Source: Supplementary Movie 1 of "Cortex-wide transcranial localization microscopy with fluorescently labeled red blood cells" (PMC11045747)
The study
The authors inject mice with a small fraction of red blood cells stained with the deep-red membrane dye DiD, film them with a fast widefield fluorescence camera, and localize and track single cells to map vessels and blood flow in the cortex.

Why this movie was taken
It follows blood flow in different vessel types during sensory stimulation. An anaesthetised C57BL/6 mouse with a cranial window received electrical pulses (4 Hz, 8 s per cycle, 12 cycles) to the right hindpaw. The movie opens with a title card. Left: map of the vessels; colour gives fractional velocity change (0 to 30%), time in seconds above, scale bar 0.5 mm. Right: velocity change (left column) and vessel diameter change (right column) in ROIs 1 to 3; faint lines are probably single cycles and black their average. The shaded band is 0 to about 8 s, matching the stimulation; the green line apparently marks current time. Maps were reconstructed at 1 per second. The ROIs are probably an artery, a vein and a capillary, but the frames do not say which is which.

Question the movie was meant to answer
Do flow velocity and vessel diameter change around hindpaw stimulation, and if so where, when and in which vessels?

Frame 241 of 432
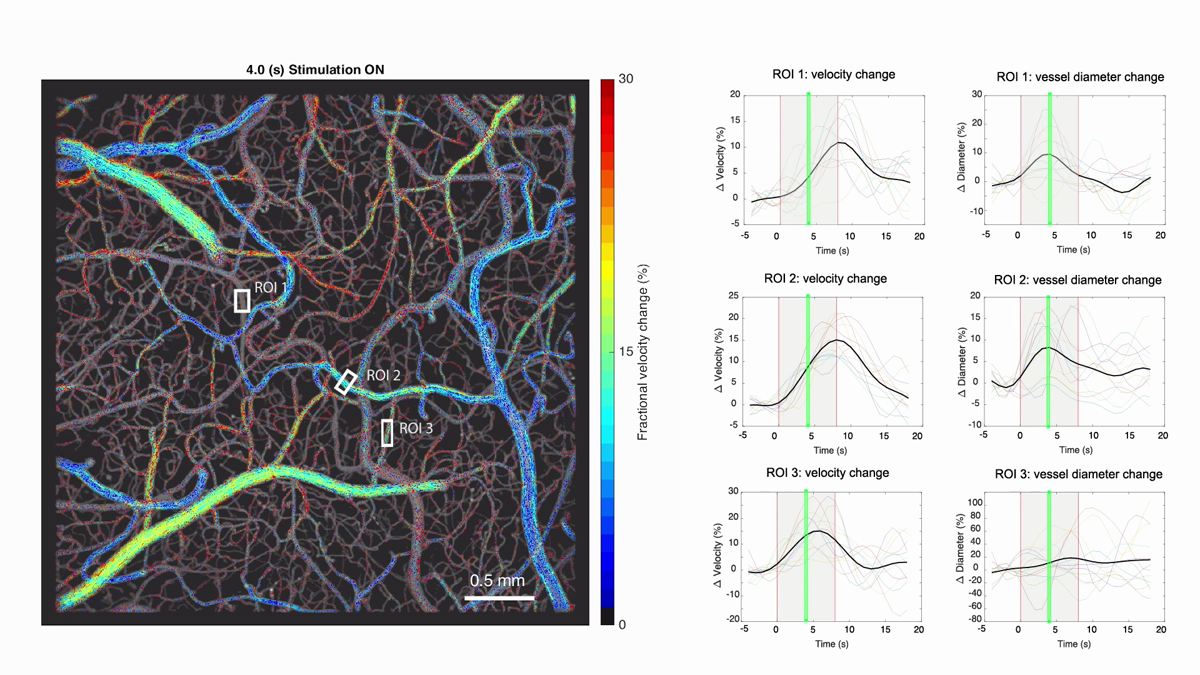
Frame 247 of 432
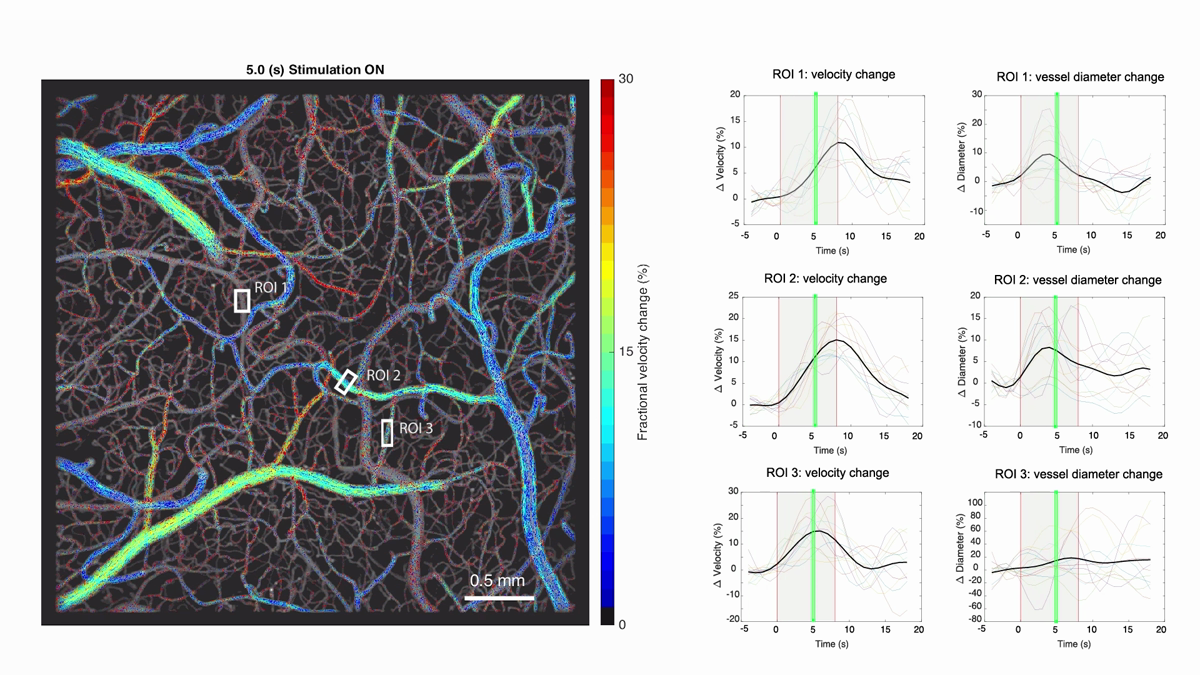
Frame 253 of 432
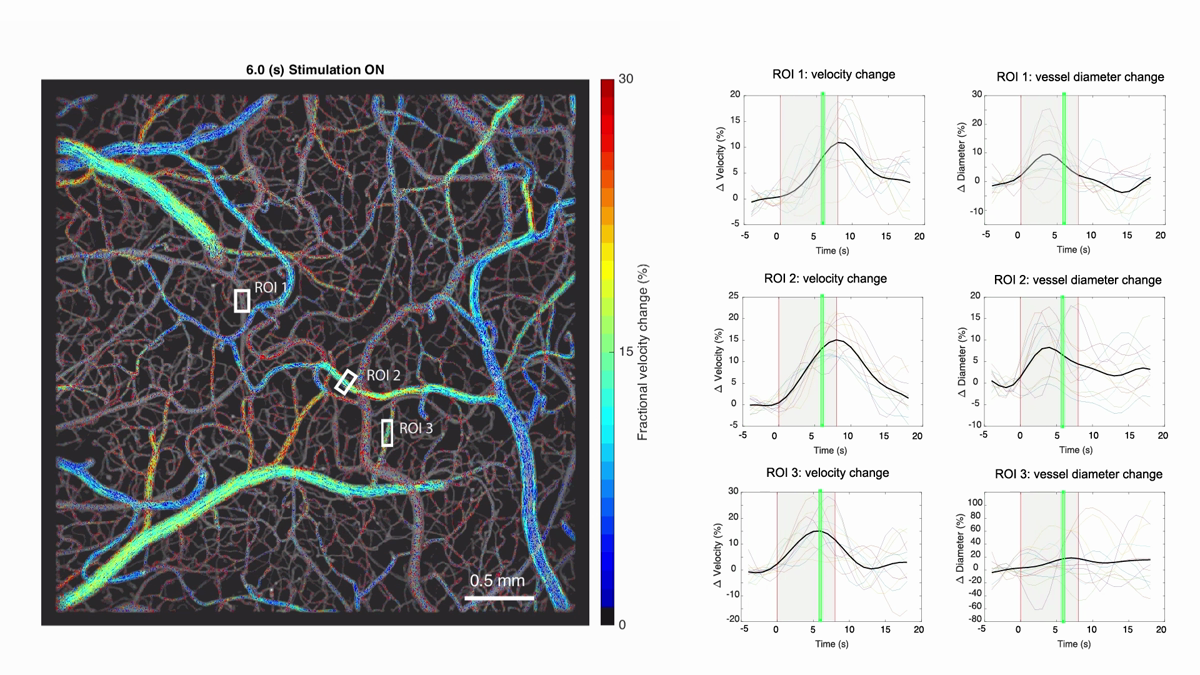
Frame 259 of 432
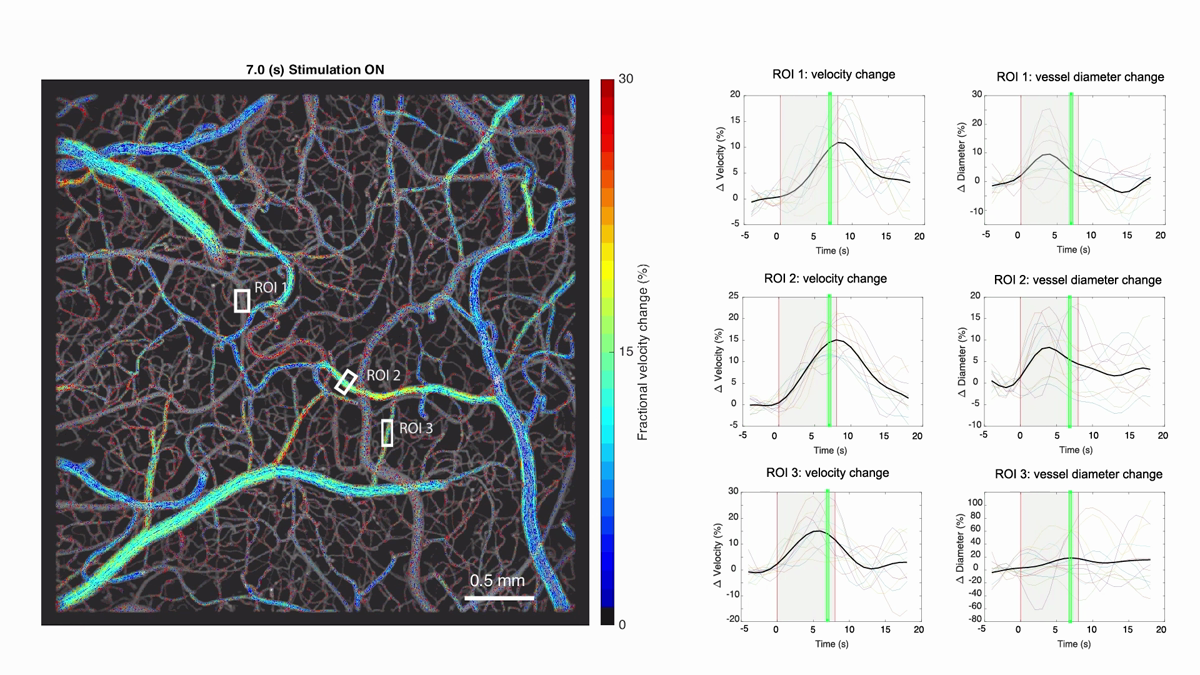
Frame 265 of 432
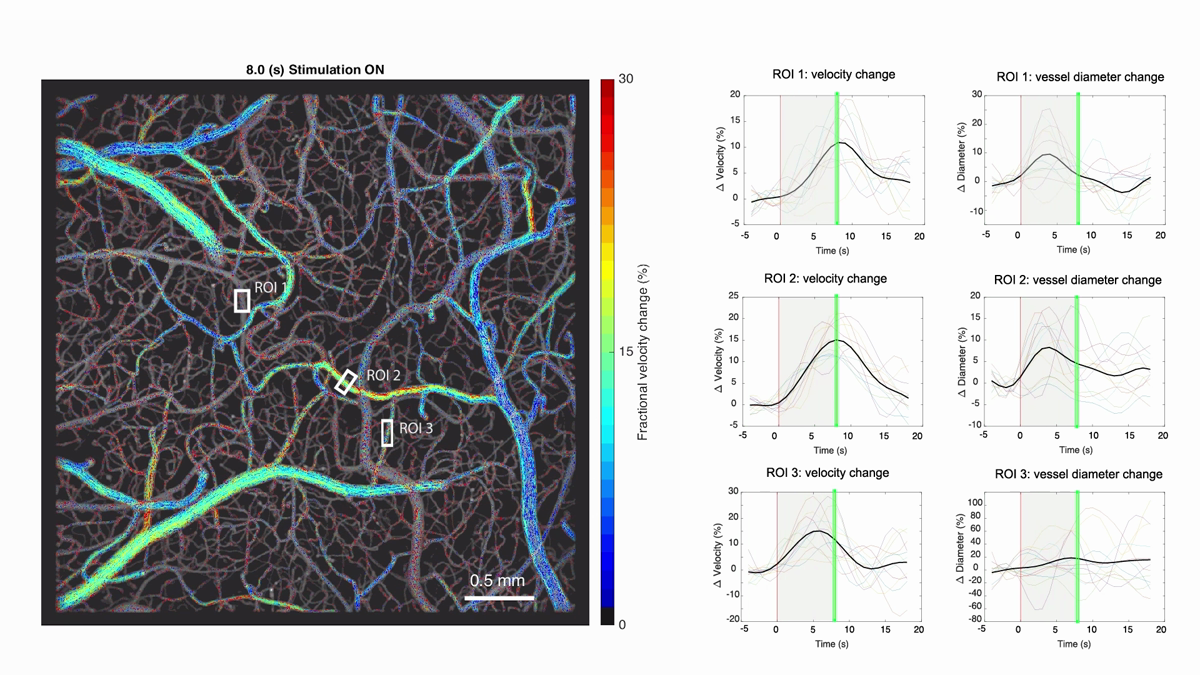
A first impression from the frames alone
Acceleration appears progressively later along one connected pial path. At 4-5 s red cells between ROI 2 and the far trunk are clearly faster while the arch beyond ROI 2 is only slightly raised. The arch approaches the ROI 2 level by 8-10 s, and the arms of the Y-junction stand out most around 13-15 s, as ROI 2 is falling. Pressure changes cross such distances almost at once, and conducted dilation is generally reported at about a millimetre per second or faster, so a lag of seconds is not explained by simple propagation. It could reflect segment-specific tone, with each segment renarrowing at a different time, or changing flow division at the junctions (inference).

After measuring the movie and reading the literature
Blood speeds up late in one arterial bridge
In one mouse, when the paw was stimulated, blood in the middle of one apparently bridging surface vessel sped up about two seconds later than near one of its ends, a delay already visible in the paper's own time-to-peak map; its cause was not tested.

First, what could not be tested: diameter along the path, flow direction, flux at the junctions, single cycles and a second animal. The cause of the delay is therefore unknown. What follows is one path in one mouse, seen in a cycle-averaged map.

When the paw is stimulated, blood in cortical surface vessels speeds up. I traced the vessel from the far right trunk through ROI 2, over the arch and through the Y-junction to the upper-left branch, and decoded the colours second by second. On the ROI 2 side, 2 of 2 pieces reach half their rise at 3.8-4.2 s (ranges within 3.4-5.0). In 3 of 4 pieces in the middle this comes at 6.4-6.8 s (ranges within 5.5-8.2), and a lag of 1.9-2.7 s fits better than a smaller copy of the same curve. The fourth, the left arm of the Y, is too weak to decide.

Several measurements limit the first reader's account. Peak and decline times mostly overlap, so only the rise is resolved. The Y's right arm peaks near 8-10 s, not 13-15 s. Beyond the Y the rise is nominally earlier again (5.3-5.7 s), which argues against steady progression, but those ranges touch or overlap the arch. One segment there rises at 3.0 s, and the two colour decodings differ locally by a second or more. Two weakly responding trunk regions are early, as a control should be, but a smaller one is unresolved.

The authors' own time-to-peak map, Fig 2d, shows the same order: ROI 2 vessel earlier, arch and Y later, far side earlier again. It comes from the same recording, so it rules against a display fault but is not a repeat, and its values run 1.5-2 s below mine. The finding is thus plotted in the paper, though not discussed in the passages I read.

A plausible account is that the path bridges two arterial branches. Arteries here widen at about 4 s and carry faster cells at about 7 s; a segment that widens with little extra flow would speed up late, as earlier work allows. Graded local demand, flow division at the Y and slow conduction remain possible. Arterial trees in two other mice peak nearly together. The second movie could not test it.

The nearest known result is the source paper itself; new here are only the centreline numbers and an unproven bridge reading. The Fig 2 scale bar disagrees threefold with the movie; Supplementary Table 1 favours the movie.

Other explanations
1. Graded local demand or a spreading dilator, about 0.25. For: amplitude falls away from ROI 2, and the far side is nominally later than the ROI 2 side. Against: the far side is nominally earlier than the middle, with overlapping ranges. No activity map for this mouse was seen.
2. Changing flow division or a shifting stagnation point at the Y, about 0.15. Needs flow direction and flux; untested.
3. Display and decoding (clipping at 0, overlaps, thin vessel, low amplitude), about 0.10. For: estimators disagree locally, segment 10 is early, the low-amplitude control is mixed. Against: the authors' TTP map shows the same late middle, although it is the same recording, not an independent repeat.
4. Conducted dilation, about 0.08. Implied speed is about 0.2-0.4 mm/s (my estimate from a check positions) against 1.15 mm/s in awake pial arteries. Anaesthesia could slow it, and the diameter front was not measured, so this is not excluded.

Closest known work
Nearest: PMC11045747 (opened), the same data, whose TTP map already shows the late middle. Left as new: only the numbers along the centreline and the unproven bridge reading.
PMC8270975 (opened, passages): response onset varies widely between compartments and arbours in mouse cortex; its introduction, citing olfactory bulb work, says red-cell velocity in a dilating compartment can fall, stay stable or rise late. Differs: no pial bridge mapped.
PMC7481125 (opened, passages): retrograde pial dilation at 1.15 mm/s, awake mice; diameter, not velocity.
PMC6286957 (opened, passages): rat pial artery dilation starts at 1 s and peaks at 3 s; diameter.
PMC7067739, PMC10519592 (abstract only): collateral flow in stroke and modelling.

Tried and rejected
Strict colour threshold lost the arch and was replaced. Diameter from coloured width was unusable. Pure amplitude scaling fits worse than a lag in 3 of 4 mid-path pieces; in the Y left arm it fits almost equally well (1.12). A 13-15 s peak of the Y arms is not supported. 'Stays fast longest' was dropped: half-fall ranges overlap. Movie 2 timing resolved no bridge.

